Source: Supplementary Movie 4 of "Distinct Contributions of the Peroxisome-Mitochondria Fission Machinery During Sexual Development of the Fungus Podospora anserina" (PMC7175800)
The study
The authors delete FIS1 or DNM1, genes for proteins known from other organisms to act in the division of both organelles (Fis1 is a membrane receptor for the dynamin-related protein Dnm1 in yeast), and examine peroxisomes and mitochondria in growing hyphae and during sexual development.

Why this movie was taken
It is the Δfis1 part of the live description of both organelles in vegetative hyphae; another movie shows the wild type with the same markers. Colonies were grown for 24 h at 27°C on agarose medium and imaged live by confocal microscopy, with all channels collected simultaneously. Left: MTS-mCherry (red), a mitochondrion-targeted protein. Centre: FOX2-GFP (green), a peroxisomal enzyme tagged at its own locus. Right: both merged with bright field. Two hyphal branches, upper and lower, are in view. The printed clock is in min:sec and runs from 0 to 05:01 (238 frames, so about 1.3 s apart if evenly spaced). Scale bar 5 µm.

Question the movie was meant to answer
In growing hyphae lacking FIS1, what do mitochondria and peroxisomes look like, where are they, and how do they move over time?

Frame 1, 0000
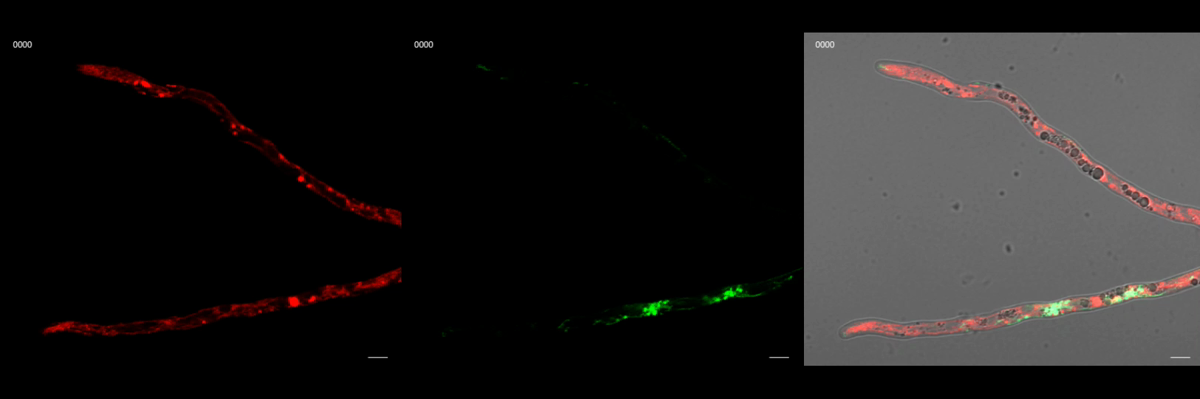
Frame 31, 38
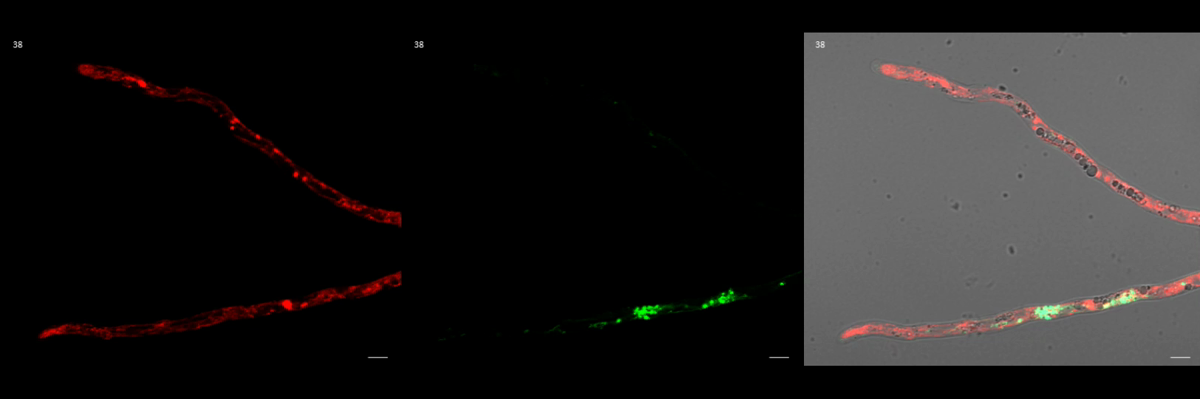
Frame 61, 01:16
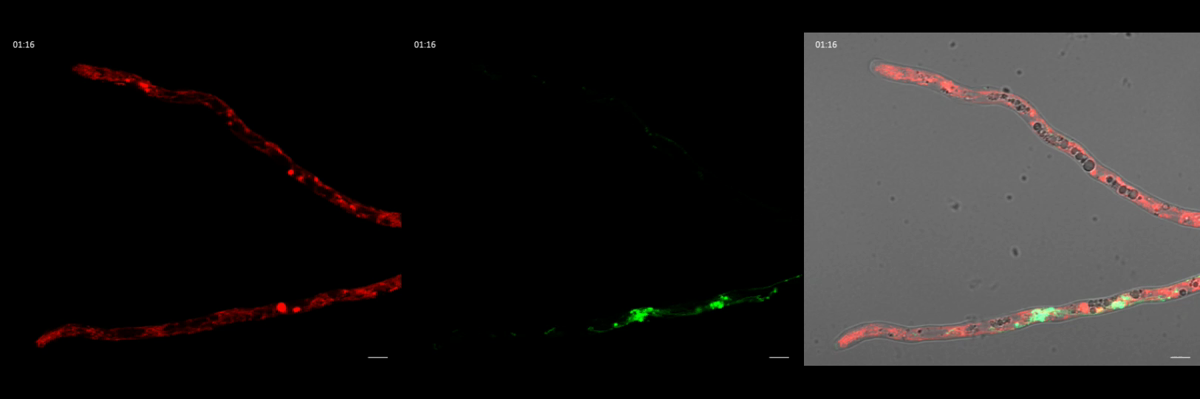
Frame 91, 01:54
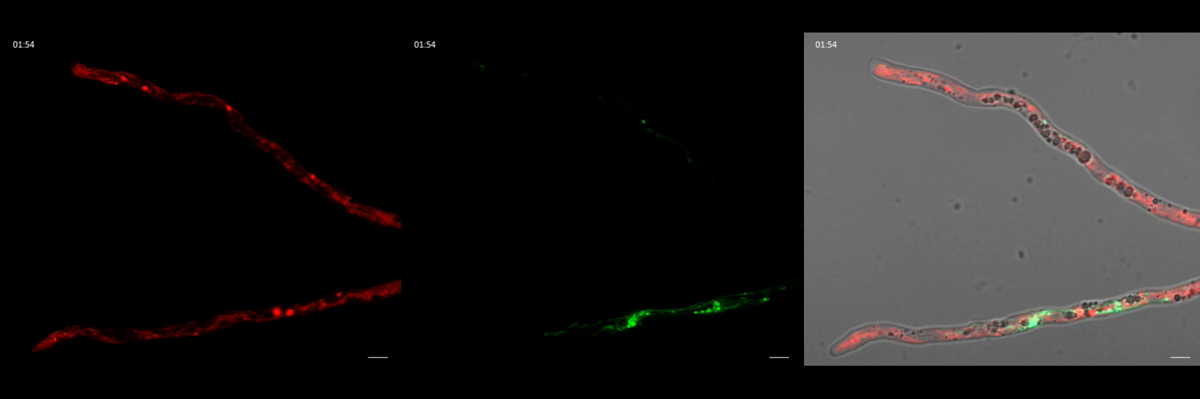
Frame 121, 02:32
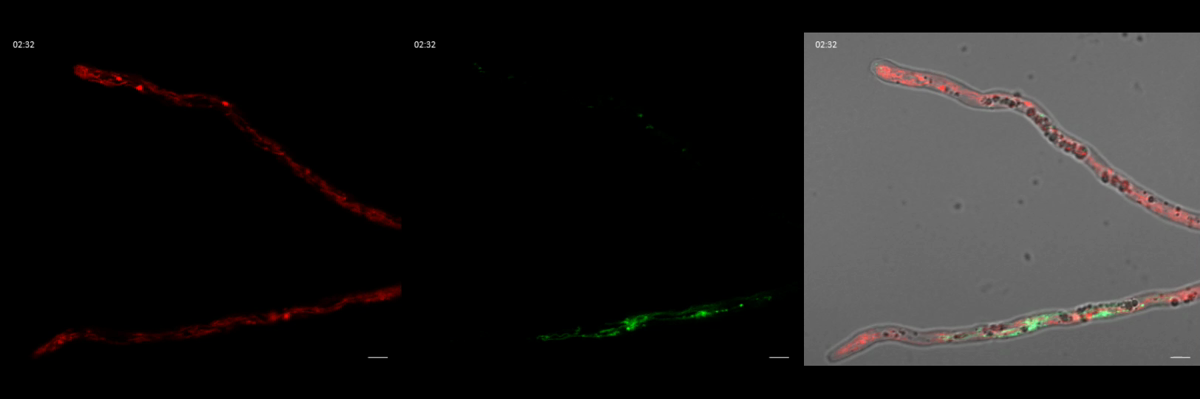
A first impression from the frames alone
Internal bodies stream tipward almost three times farther than the tip grows. Seen, relative to the wall: dark vacuole- or droplet-like bodies travel about 22 µm while the apex extends only about 8 µm. Late in the movie, bodies far back move 3–4 µm per interval and those near the tip about 1.5 µm, so the contents are being compressed. In the lower hypha the contents and tip stay nearly matched. Inference: simple plug flow feeding growth cannot easily explain the upper hypha, because the tube volume added is much smaller than the displacement. Either cytosol returns backward around the organelles, the organelles are pulled through the cytosol by motors, or water leaves near the tip. Apical widening could absorb part of the excess.

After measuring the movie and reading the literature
Swelling, splitting tip absorbs most inner flow
In one fungal hypha the contents moved forward about 22 µm while the tip lengthened only about 9 µm, but in the same five minutes the tip swelled and became two-lobed, and its estimated volume gain is close to what simple forward flow would need, so the excess alone is no evidence for return flow or special transport.

A fungal hypha grows at its tip, and its contents drift forward to fill the new tube. The first reader saw contents in the upper hypha outrunning the tip and argued that plain forward flow could not easily explain it. The observation holds, in 1 of 4 measurable hyphae. The argument is not supported, though its aside that apical widening could absorb part of the excess was right.

The stage drifts about 9 µm; five background particles agree and it can be removed. In the straightened hypha the apex advances 9.3 µm while eight dark bodies advance 12 to 26 µm, the largest 22 µm. Mitochondria move forward at similar speeds and no lane of organelles moves steadily backward. The lower hypha is nearly matched, and two hyphae in other movies show no excess, one judged by eye and one without drift correction.

The missing piece is the apex. A slender taper becomes a broad bulb about 1.5 times wider than the tube behind, then two lobes. Its gain in volume equals 94 px of tube if round, 73 px if only as high as the tube, against 89 px for the largest body. Over the whole movie 5 of 8 bodies fall inside the plug-flow prediction; the front one falls short and the two rearmost exceed it. Contents keep a fairly steady pace (18, 24, 21, 26 px per quarter) while elongation falls (16, 11, 6, 4 px). Length stops being a fair measure of growth.

The fit in time is weaker. At frames 61 and 121 only 1 of 8 bodies lies inside the prediction, the rest below; at frame 181, 4 of 8. From frame 61 on, five bodies exceed even the round-tip prediction by 1 to 12 px, so early and late errors partly cancel. The faint, hand-read early outline may be to blame, but a modest return flow, motor pulling or water loss cannot be excluded. I put bulk flow into a swelling apex at about 70%.

The slowing toward the tip is real. A wider tube in front explains part; the growing mitochondria-free cap, 2.3 to 4.3 µm, suggests fluid slipping ahead of organelles, which is inference. Without depth data, a cytosolic tracer or inhibitors, the cause is untested, and the lobes were not followed to two branches.

In the passages and Figure 2 that I read, the paper does not discuss flow or apex shape; its supplements were not opened. Tipward bulk flow and apical branching are both known.

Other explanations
1. Backward return of cytosol around organelles, about 10%. For: five rear bodies modestly exceed prediction during swelling. Against: no persistent backward lane of organelles. Clear cytosol was not seen directly.
2. Organelles hauled through cytosol by motors, about 12%. For: same modest late excess; motor transport of such organelles is established in fungi. Against: large and small dark bodies and mitochondria have similar speeds; front bodies lag the fluid prediction and the tip-to-mitochondria gap grows from about 2.3 to 4.3 µm.
3. Water leaving near the tip, about 8%. For: same excess. Against: not needed over the whole movie; untested.
4. Stage drift or curved-axis error: excluded, the excess survives both corrections.
Slowing toward the tip (47 px in front, about 100 behind) is real. A wider tube in front (18-19 against 16 px, area about 1.3 times) explains part; fluid slipping ahead of organelles into the clear cap may explain more (inference).

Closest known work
PMC12069525 (opened by passages; Trichoderma reesei) is nearest: organelles drift passively tipward with bulk cytoplasmic flow in the first three cells, tied to tip growth. Same: tipward drift of organelles. Different: no volume budget for a swelling or splitting tip in the passages read.
PMC10213032 (opened by passages; Podospora anserina): apical branching is a normal growth mode, slightly behind the apex. Different: network statistics, no intracellular flow in the passages read.
PMC2694278 (opened by passages): bulk cytoplasm movement to the colony edge in Neurospora; cites Lew 2005, 'Mass flow and pressure-driven hyphal extension in Neurospora crassa', by title the most direct precedent, not opened.
PMC5745230 and PMC5519613 (abstracts only): cytoplasmic flow through septa.
Left as new: only the single-case volume comparison at a swelling, two-lobed apex.

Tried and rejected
Stage drift as the source: about 9 µm, removed with five agreeing particles. Curved-axis error: removed by straightening. Automatic edge finding on single windows failed where dark bodies touch the wall, so wall width is a percentile over many windows and apex outlines are hand-read. Lower-hypha tip and Movie 8 tip and wall trackers locked on to background; those values come from the kymograph and by eye. Some near-tip and rearmost trackers scored poorly or locked on to static dust and were not used; trackers used had minimum scores of 0.66 or higher. A claim that plug flow fits at every time was dropped: intermediate times fit poorly.

